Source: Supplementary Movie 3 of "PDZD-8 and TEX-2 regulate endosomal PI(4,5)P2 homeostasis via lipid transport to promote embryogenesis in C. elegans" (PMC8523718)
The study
The authors use early C. elegans embryos to ask what four SMP-domain proteins (PDZD-8, TEX-2, TMEM-24, ESYT-2) do. These proteins carry a lipid-harbouring domain and are anchored to the endoplasmic reticulum. The authors knock them out singly and in combinations and film live embryos with fluorescent markers during early embryogenesis.

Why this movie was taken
It compares knockout combinations. Left, wild-type control (WT); middle, mutant lacking all four SMP proteins (QKO); right, mutant lacking only PDZD-8 and TEX-2 (DKO). All express NMY-2::GFP, a GFP-tagged non-muscle myosin II, a motor protein that controls contractility of the plasma membrane. The display is greyscale and appears inverted, so darker means more GFP signal. Each panel is an equatorial plane of one representative embryo, by spinning disc confocal microscopy, one image every 5 s; the printed clock (min:s) runs from 00:00 to 13:00. Image size 56.54 x 39.82 µm, apparently per panel. Parts of other embryos are visible at the edges of the right panel.

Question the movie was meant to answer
Where is NMY-2::GFP in the embryo over time, and does its distribution differ between the three genotypes?

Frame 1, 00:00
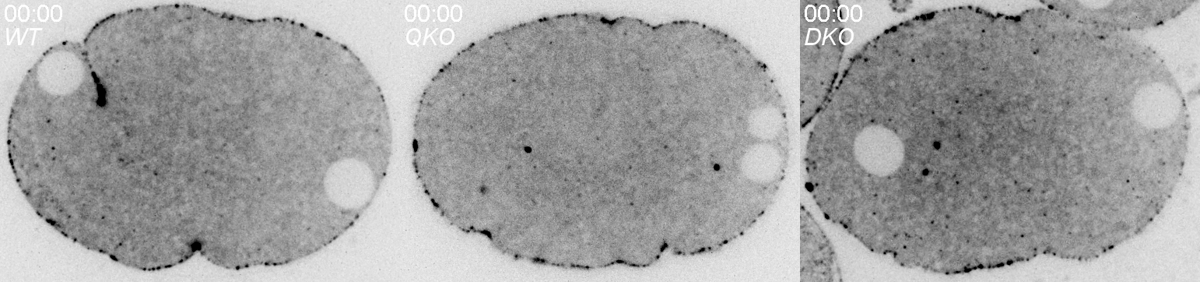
Each panel shows a one-cell embryo in which NMY-2 forms contractile foci with actin beneath the plasma membrane. In wild-type zygotes generally, these foci pull the surface into ruffles. A sperm-derived cue then relaxes the posterior cortex, myosin flows anteriorly, and the pronuclei meet before mitosis and cytokinesis. The SMP proteins sit on the ER and can carry lipids, some of them at ER–plasma membrane contacts. The comparison therefore asks whether losing two or all four of them alters where myosin assembles.

All three embryos appear to be in the polarizing, ruffling phase. Myosin puncta line most of the periphery and gather at infoldings, most strikingly in WT, where a deep anterior furrow carries a myosin-rich tip. The pronuclei exclude NMY-2 and so appear as pale discs. They lie near opposite ends in WT, while in DKO the presumed maternal one has moved inward. QKO has two adjacent pale discs at the presumed posterior end; whether these are both parental pronuclei is unclear from one plane.

QKO and DKO already contain large, compact NMY-2 bodies deep in the cytoplasm, two of them conspicuous in the DKO close-up among smaller specks. WT has only faint specks. These bodies could be myosin on internalized membrane or protein aggregates; one frame cannot decide.

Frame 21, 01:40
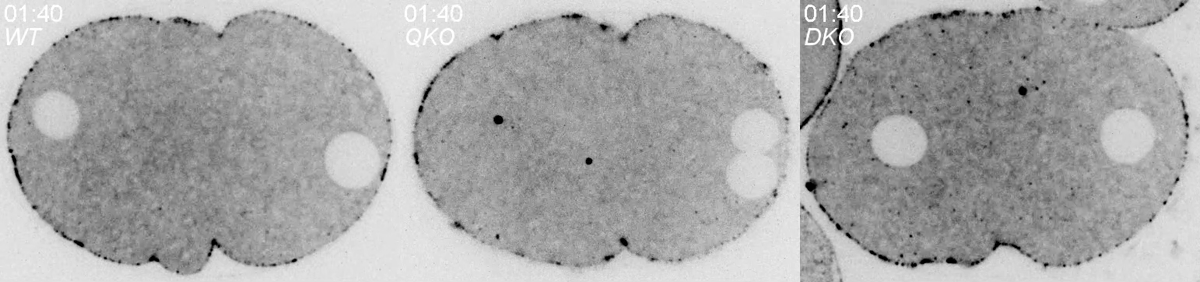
All three zygotes are progressing from local ruffling toward pseudocleavage, the transient constriction where contractile anterior cortex meets relaxed posterior cortex. By 01:40, WT and QKO have opposing mid-embryo furrows with NMY-2 at their tips, and DKO has one clear indentation. Coarser myosin patches lie mainly on the anterior side, with finer puncta posteriorly, consistent with anterior-directed cortical flow.

The deep WT fold retracts within about a minute. Its myosin-rich tip shrinks as the fold opens, and no large body remains in this plane. Probably the actomyosin disassembles as tension falls and the membrane returns to the surface.

QKO and DKO still contain compact NMY-2 bodies deep inside, and several can be followed for half a minute or more while they drift only slightly. In the anterior half of QKO, one grows from a speck at about 00:45 to roughly 1.4 µm and stays, while a central one dwindles by about 01:20. A DKO body appears near 00:55, grows to a similar size and stays. Gradual growth and loss in place could be myosin assembling on and leaving a stable internal structure, or slow passage through the focal plane. Their origin remains unseen.

The two QKO nuclei enlarge side by side, which suggests they are pronuclei importing material. In DKO, the posterior pronucleus moves about 4 µm inward.

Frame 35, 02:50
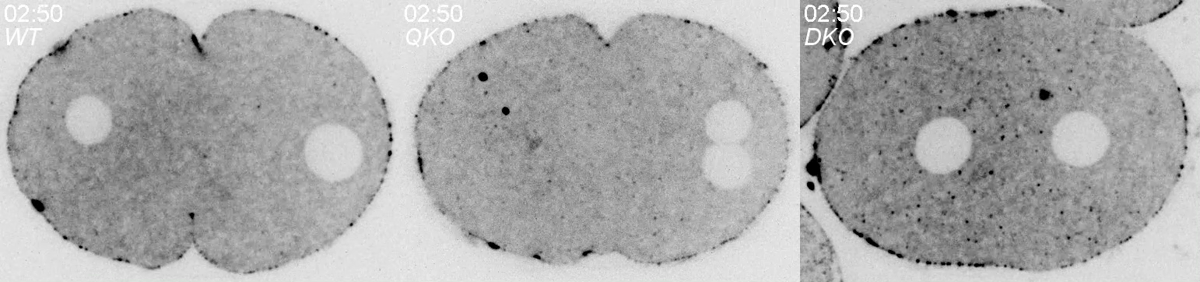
The zygotes' timing now diverges, so myosin must be compared by stage as well as clock. WT is in full pseudocleavage, with opposing furrows ingressing and NMY-2 at their tips. In QKO, the furrow deepens mainly on one side. DKO relaxes its furrow by about 02:40, and its pronuclei converge faster over the last 25 s, probably because dynein pulls the maternal pronucleus along sperm-aster microtubules. Both QKO nuclei move inward together, suggesting they are physically linked; their parental origin remains unclear.

The anterior QKO body persists almost in place, about 1.2–1.4 µm across. Another grows from a speck near the anterior cortex after about 01:55 and also stays. A third appears from 02:15 and dissolves into a diffuse patch at 02:50, by dispersal or by leaving focus. Lifetimes of a minute or more, unlike ephemeral cortical foci, fit either internal membrane or aggregates. DKO's bodies turn over: the one present since 00:55 shrinks after 01:50 and is gone by about 02:00, and others appear from 02:35.

DKO also gains fine cytoplasmic puncta, from roughly 30 to 55 in this plane, while WT keeps fewer than ten. Its myosin thickens at the anterior pole, though some of the dense material there lies outside the zygote and may be a polar body.

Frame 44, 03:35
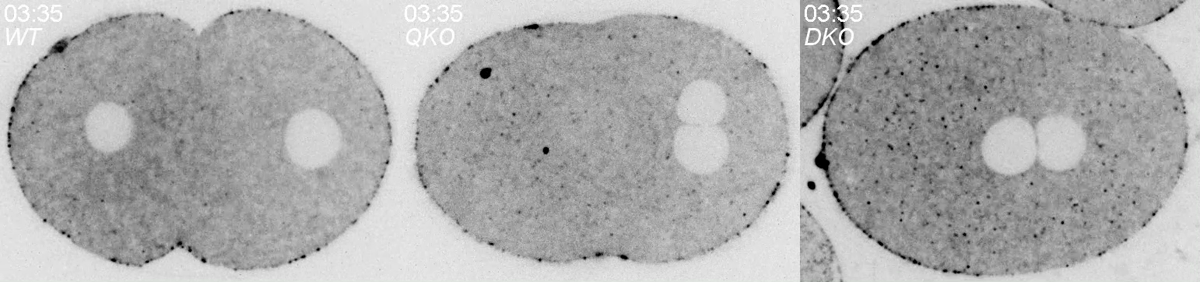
The three zygotes are leaving the strongly contractile phase. In WT, NMY-2 concentrates at the furrow tips until about 03:10, then dwindles as both furrows become shallower. The coarse anterior patches mostly give way to finer puncta, probably as actomyosin foci disassemble. QKO follows the same course and is nearly smooth by 03:35.

DKO completes pronuclear meeting. The maternal pronucleus travels quickly until about 03:05, then slows, and by 03:30 the two nuclei press together along a flattened interface. WT pronuclei remain far apart. The QKO nuclei move anteriorly as an abutting pair, resembling the centration of joined pronuclei, though their origin is still unproven.

In QKO, the body near the anterior cortex persists, while the older one beside it shrinks to a speck by about 03:20. The blurred body is sharp again at 03:05 near the same place, through return to focus or rebuilding of its myosin. The large DKO body becomes irregular and is lost by about 03:10.

Fine cytoplasmic puncta multiply as the mutant cortices quieten, to roughly 35 in the QKO plane and nearly 90 in DKO, while furrowed WT still shows about ten or fewer. These puncta therefore do not need furrowing; they may even form as cortical myosin is released.

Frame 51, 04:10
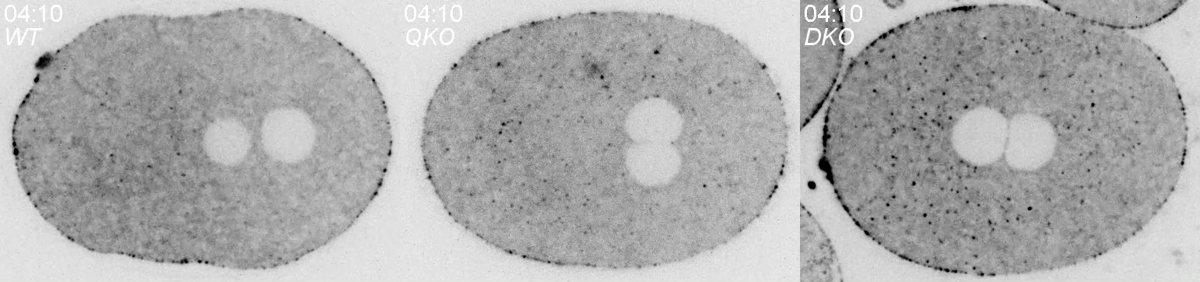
The WT zygote now passes from cortical contraction to microtubule-driven pronuclear migration. Both pseudocleavage furrows relax, leaving shallow undulations by 04:10, and their NMY-2 tips disperse. The maternal pronucleus creeps at first, picks up speed from about 03:40, and peaks near 0.75 µm/s after 04:00, nearly reaching the slowly advancing paternal one. In other wild-type zygotes, a force between the maternal pronucleus and the sperm asters contributes to such a fast phase lasting tens of seconds (PMC5838244). Its brief shrinking and blurring at 04:00–04:05 fits a dip out of the focal plane. WT thus repeats DKO's sequence about 50–60 s later, so the offset is mostly developmental stage.

The QKO nuclei travel toward the centre still abutting, while the DKO pair centres more slowly and tilts slightly, perhaps starting nuclear–centrosome rotation.

The large QKO bodies do not last: the anterior and central ones shrink and are gone by 04:00, and a diffuse cluster appears at 04:10. Dispersal or drift out of focus could explain this. Fine cytoplasmic puncta meanwhile peak in DKO, at over 90 in this plane, and keep rising in QKO; in WT they only begin to increase as its furrows relax. The same order in all three suggests that fine puncta accompany the end of pseudocleavage.

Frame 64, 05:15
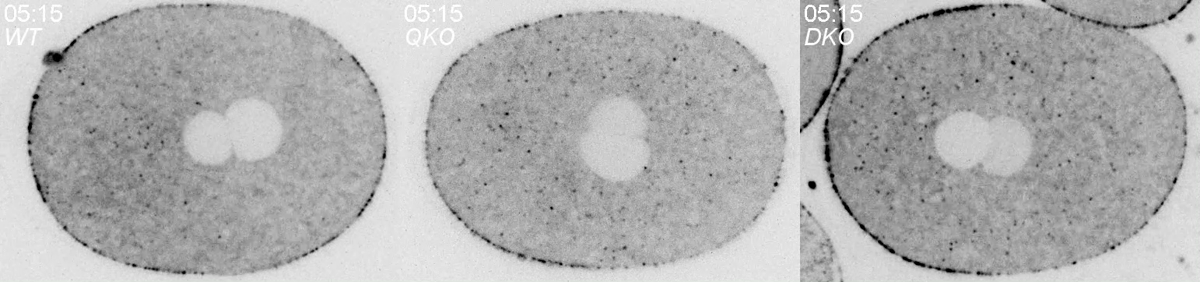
DKO now begins to enter mitosis while WT and QKO are still positioning their nuclei. WT pronuclei meet by about 04:20, then move anteriorly as a tilted, abutting pair, probably pulled on sperm-aster microtubules by dynein. The QKO pair reaches nearly mid-embryo while its nuclei remain stacked across the long axis. DKO's pair shifts little and its tilt fluctuates. From about 04:55 its posterior nucleus slowly fills with NMY-2 while keeping its outline and its neighbour stays clear, so its envelope is probably starting to leak rather than the nucleus leaving focus.

The WT cortex becomes smooth, so pseudocleavage has fully resolved. NMY-2 remains at the cortex as fine puncta, and in DKO it forms a denser, more continuous anterior band, fitting persistent polarity with little net contraction.

QKO's diffuse cluster fades after 04:30 and is lost by 04:55, through dispersal or focal drift. Fine cytoplasmic puncta now occur in all three: about 25 in the WT plane, 55–60 in QKO and 80 in DKO, where they have begun to decline. Their presence therefore does not distinguish the genotypes, although both mutants have more of them; whether that is a mutant trait cannot be judged from one embryo each.

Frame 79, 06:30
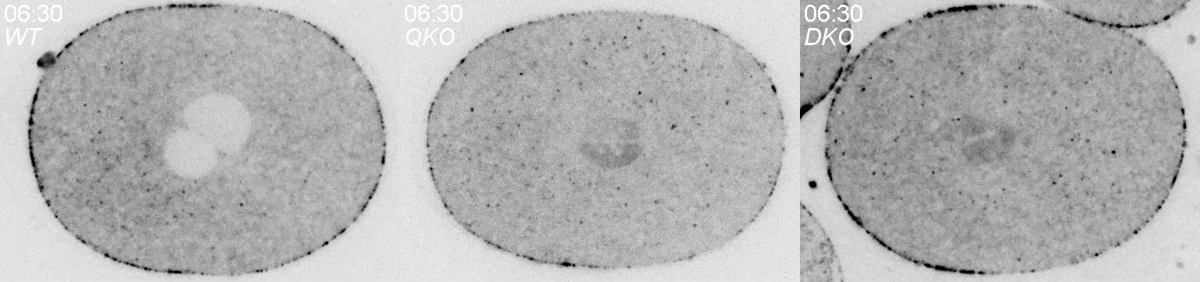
QKO and DKO now enter mitosis as their nuclear envelopes become permeable, while both WT pronuclei still largely exclude NMY-2. In DKO the posterior nucleus keeps filling first and matches the cytoplasm by about 06:00; the anterior one stays distinctly pale until about 06:05 and loses its contrast by 06:20. In QKO the two nuclei dim together at first, but one, the larger at the start, reaches the cytoplasmic level near 06:10, some 10–15 s before its partner. Staggered opening thus occurs in both mutants.

The former nuclear regions then become darker than the cytoplasm, probably because soluble NMY-2 enters a forming spindle space that excludes yolk and organelles. In other C. elegans embryos, tubulin and many other proteins likewise gather there after nuclear envelope breakdown (PMC9273622). Pale streaks within could be chromosomes or remaining envelope.

The WT pair moves slightly anteriorly and its tilt steepens, consistent with nuclear–centrosome rotation. WT met later than DKO, so this lag fits stage difference.

The cortex stays smooth. Fine puncta thin out in the mutants, by about 40% in DKO since 05:20, but not yet in WT. One larger QKO body lasts only about 20 s around 06:00.

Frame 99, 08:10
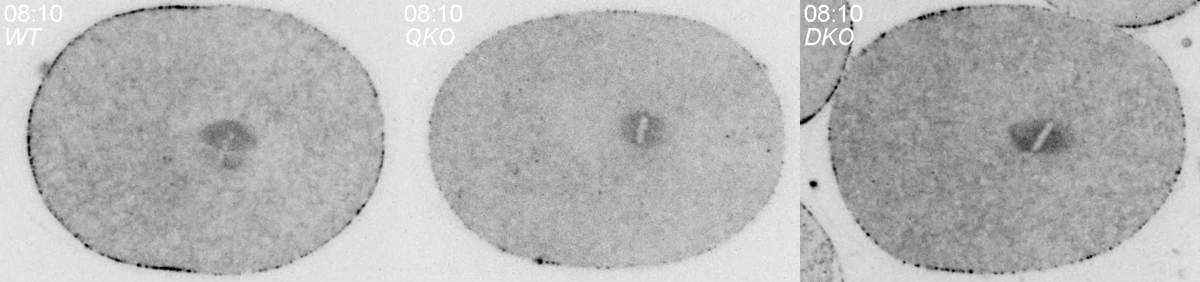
All three zygotes now build mitotic spindles. WT finally permeabilizes its pronuclei: from about 06:35 NMY-2 leaks first into the posterior one, as in DKO, matches the cytoplasm by about 07:00, then exceeds it from 07:10, with the anterior nucleus some 10–15 s behind. This supports accumulation in the spindle region as a normal step rather than a mutant defect.

The pale streaks include chromosomes, which exclude NMY-2. In DKO, two separate streaks join across the former pronuclear boundary into one straight metaphase-like plate by 08:10. In QKO, a crossing streak along the old interface fades by about 07:35, probably as envelope membrane between the pronuclei clears, leaving an upright plate. WT still shows a cross, so it lags in prometaphase.

The spindles move posteriorly, about 2 µm in WT and QKO and about 5–6 µm in DKO, whose spindle starts furthest anterior and moves mainly after 07:35 as its plate steepens. Stronger posterior cortical dynein pulling probably drives this.

Cytoplasmic puncta become sparse in every genotype and the cortex stays smooth, though QKO keeps one dense cortical patch. Mitosis probably suppresses myosin assembly before cytokinesis.

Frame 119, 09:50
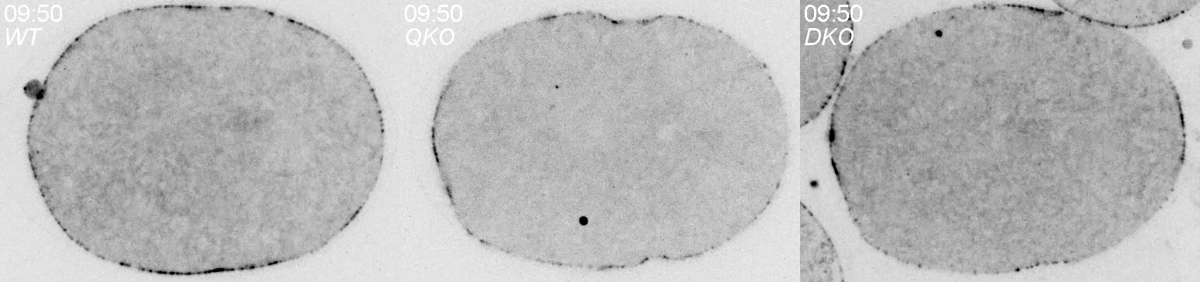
All three zygotes go from metaphase into anaphase, and the contractile cortex switches back on as they do. DKO and QKO chromosomes separate almost together, at about 08:20–08:25, while WT lines up one plate until about 09:15 and separates its chromosomes near 09:25. The QKO spindle swings 4–5 µm from side to side between 08:10 and 08:45, fitting the transverse rocking that cortical pulling causes in anaphase (PMC13712525). NMY-2 fades from each spindle region as it elongates, probably by mixing back into the cytoplasm.

Within a minute of separation, the mutants assemble long, thick cortical NMY-2 patches, largest in DKO around 09:15, probably through renewed RhoA activity as CDK1 falls. QKO then forms opposing shallow furrows by 09:50, with only slight indentations in DKO. WT shows mostly fine puncta; its anaphase, a minute later, may explain this difference.

Large bodies reappear in both mutants from about 08:55–09:00. In DKO, an anterior cortical patch rounds into an inward bulge by 09:15–09:20. The bulge is then lost, a diffuse spot lies just inside at 09:35, and a sharp body about 1.7 µm wide is there at 09:40, shrinking by 09:45 and gone by 09:50. This is the best hint yet that bodies detach from the cortex, perhaps with membrane, though the link between bulge and body is inferred.

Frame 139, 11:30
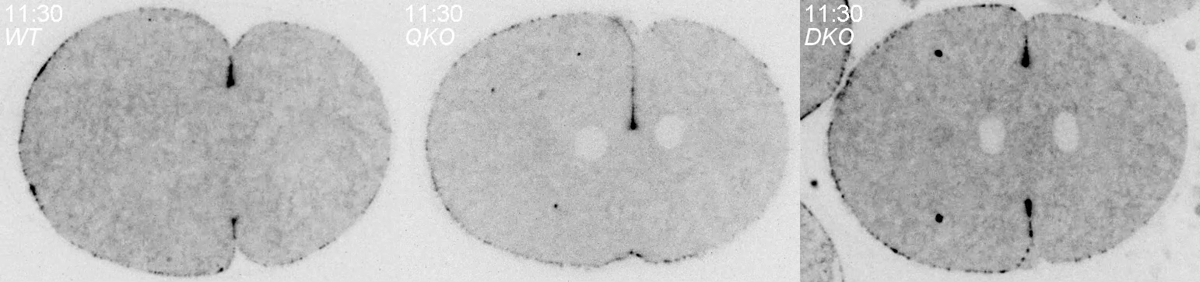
All three zygotes are now dividing into a larger anterior and a smaller posterior cell, as NMY-2 concentrates in the contractile ring and draws the membrane inward. DKO ingresses from both sides and QKO mainly from one, its leading tip nearly halfway across by 11:30. Lopsided closure is also normal in wild-type zygotes, so this alone is not a defect.

WT lags, but from 10:05 to 10:40 it too builds long, thick cortical patches, then furrows with dense tips by 10:55. The mutants' earlier thick patches therefore mostly reflected stage. Elsewhere, cortical myosin thins as the ring strengthens, probably through flow toward the equator and local disassembly.

Daughter nuclei are visible in both mutants by 09:55 and grow while excluding NMY-2, showing resealed, importing envelopes; WT shows none.

QKO's large body fades at 10:00, is sharp again at 10:05–10:10 and is gone by about 10:20, while smaller ones come and go nearer the anterior end. One DKO body, about 1.5 µm wide, remains from 10:40, and a second grows from a speck at 11:00 to about 1.1 µm by 11:30, whereas WT has only small, brief specks. With stages now overlapping, persistent large bodies remain the clearest genotype difference.

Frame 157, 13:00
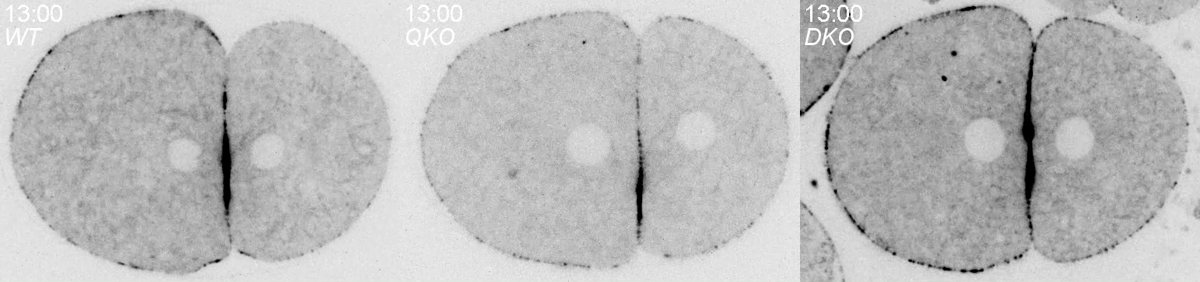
All three embryos finish ingression in this plane, as the contractile ring draws the new membranes together between the anterior AB and posterior P1 cells. The paired furrow tips in WT and DKO nearly touch by 12:45 and merge into one thick NMY-2 band by 13:00. QKO's single deep furrow crosses to a shallow opposing fold. Abscission cannot be judged here.

WT closes with the mutants although it entered anaphase about a minute later. Its opening narrows from about 30 to 12 µm in some 75 s, against roughly 100 s in each mutant, so ingression may be slower in the mutants, though one embryo each cannot establish that. WT daughter nuclei emerge faintly by 12:30 and sharpen quickly; their earlier absence may partly reflect focal plane.

NMY-2 puncta thicken again over AB in WT and especially DKO, probably as cortical contractility rebuilds.

DKO's older AB body shrinks to a speck by 12:00. The newer one grows until about 12:00, to 1.4 µm, then shrinks to about 0.8 µm, with a companion beside it from 12:20. Another appears in P1 from 12:05 to 12:25, so bodies are not confined to AB. QKO's bodies come and go. The bodies thus seem dynamic rather than inert, fitting myosin coats that disassemble on internalized membrane, though focal drift remains possible and no membrane is labelled.

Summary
In the one-cell C. elegans embryo, NMY-2 assembles with actin beneath the plasma membrane to generate tension, and cell-cycle and polarity signals set when and where. From 00:00 to about 03:35 all three zygotes ruffle and furrow, with coarser myosin anteriorly. The cortex then relaxes and pronuclei migrate, meeting by about 03:30 in DKO and 04:20 in WT; QKO's paired nuclei move together to the centre. As the cortex quietens, fine cytoplasmic puncta multiply, then thin out in mitosis. Nuclei start to leak from about 05:00 in DKO and 06:35 in WT, and spindles form. After anaphase begins (about 08:20–08:25 in both mutants, near 09:25 in WT) thick cortical patches return, probably through RhoA, then myosin concentrates in the contractile ring. By 13:00 a myosin-rich boundary separates AB from the smaller P1 in every embryo. Mutant cells also carry compact internal NMY-2 bodies, which grow and shrink over tens of seconds to minutes. Losing these SMP proteins therefore spares the basic contractile programme in these embryos but apparently allows misplaced myosin assembly.

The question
NMY-2 lies mainly at the cortex, moving from ruffles and pseudocleavage furrows to the cytokinetic ring, with a diffuse cytoplasmic pool. The genotype difference is large, compact cytoplasmic bodies, about 1–1.7 µm across, in QKO and DKO (00:00 in both, 03:35 in QKO, 09:40–09:50 in both, 13:00 smaller in DKO), whereas WT has only small specks. They are absent at 05:15, when fine puncta occur in all three; these peak near 30 in the WT plane, 60 in QKO and 95 in DKO, but could vary between embryos. WT's dense tip at 00:00 is a membrane fold that retracts. DKO resembles QKO, suggesting that loss of PDZD-8 and TEX-2 suffices. The movie answers the question partly: the localization is clear, but one embryo per genotype and one plane leave frequency open, and no membrane is marked here. The study's companion movies supply that marker: in another QKO embryo most NMY-2 bodies also carry a PI(4,5)P2 sensor (195 of 266 detections, against 2 of 266 random positions).

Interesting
First, the large bodies seem to follow cortical contractility: prominent during ruffling, scarce and brief in mitosis, back from about 09:00. The same RhoA and CDK1 rhythm might load myosin onto internal membrane, perhaps endosomes with excess PI(4,5)P2. A companion movie of a DKO embryo also depleted of PI(4,5)P2 phosphatases supports a passing coat: NMY-2 covers much of one PI(4,5)P2 vesicle and leaves it within about 30 s, while the vesicle remains. Confidence is moderate for coats, low for the rhythm, given focal drift. Z-stacks with PI(4,5)P2, actin and RhoA reporters would test it.

Second, NMY-2 enters the posterior, presumably paternal, pronucleus first in DKO and WT, and one QKO nucleus also leads. Its envelope may open earlier through closer contact with centrosomes, near which pore disassembly is known to start (PMC10355831). The order is fairly clear, the cause uncertain. Lamin and nucleoporin markers with centrosome labels in many embryos would test it.

Third, QKO begins with two adjacent nuclei at the posterior end, which later contribute to one spindle. The maternal nucleus normally lies opposite the fertilization site, and neighbouring pronuclei are rare in controls (PMC11288632). Sperm may have entered or streamed near it, or one nucleus could be extra. A quadruple mutant in each of two companion movies starts with nuclei far apart, so this is probably not a constant feature of the genotype. Labelled sperm chromatin, polar body position and counts across embryos would decide.

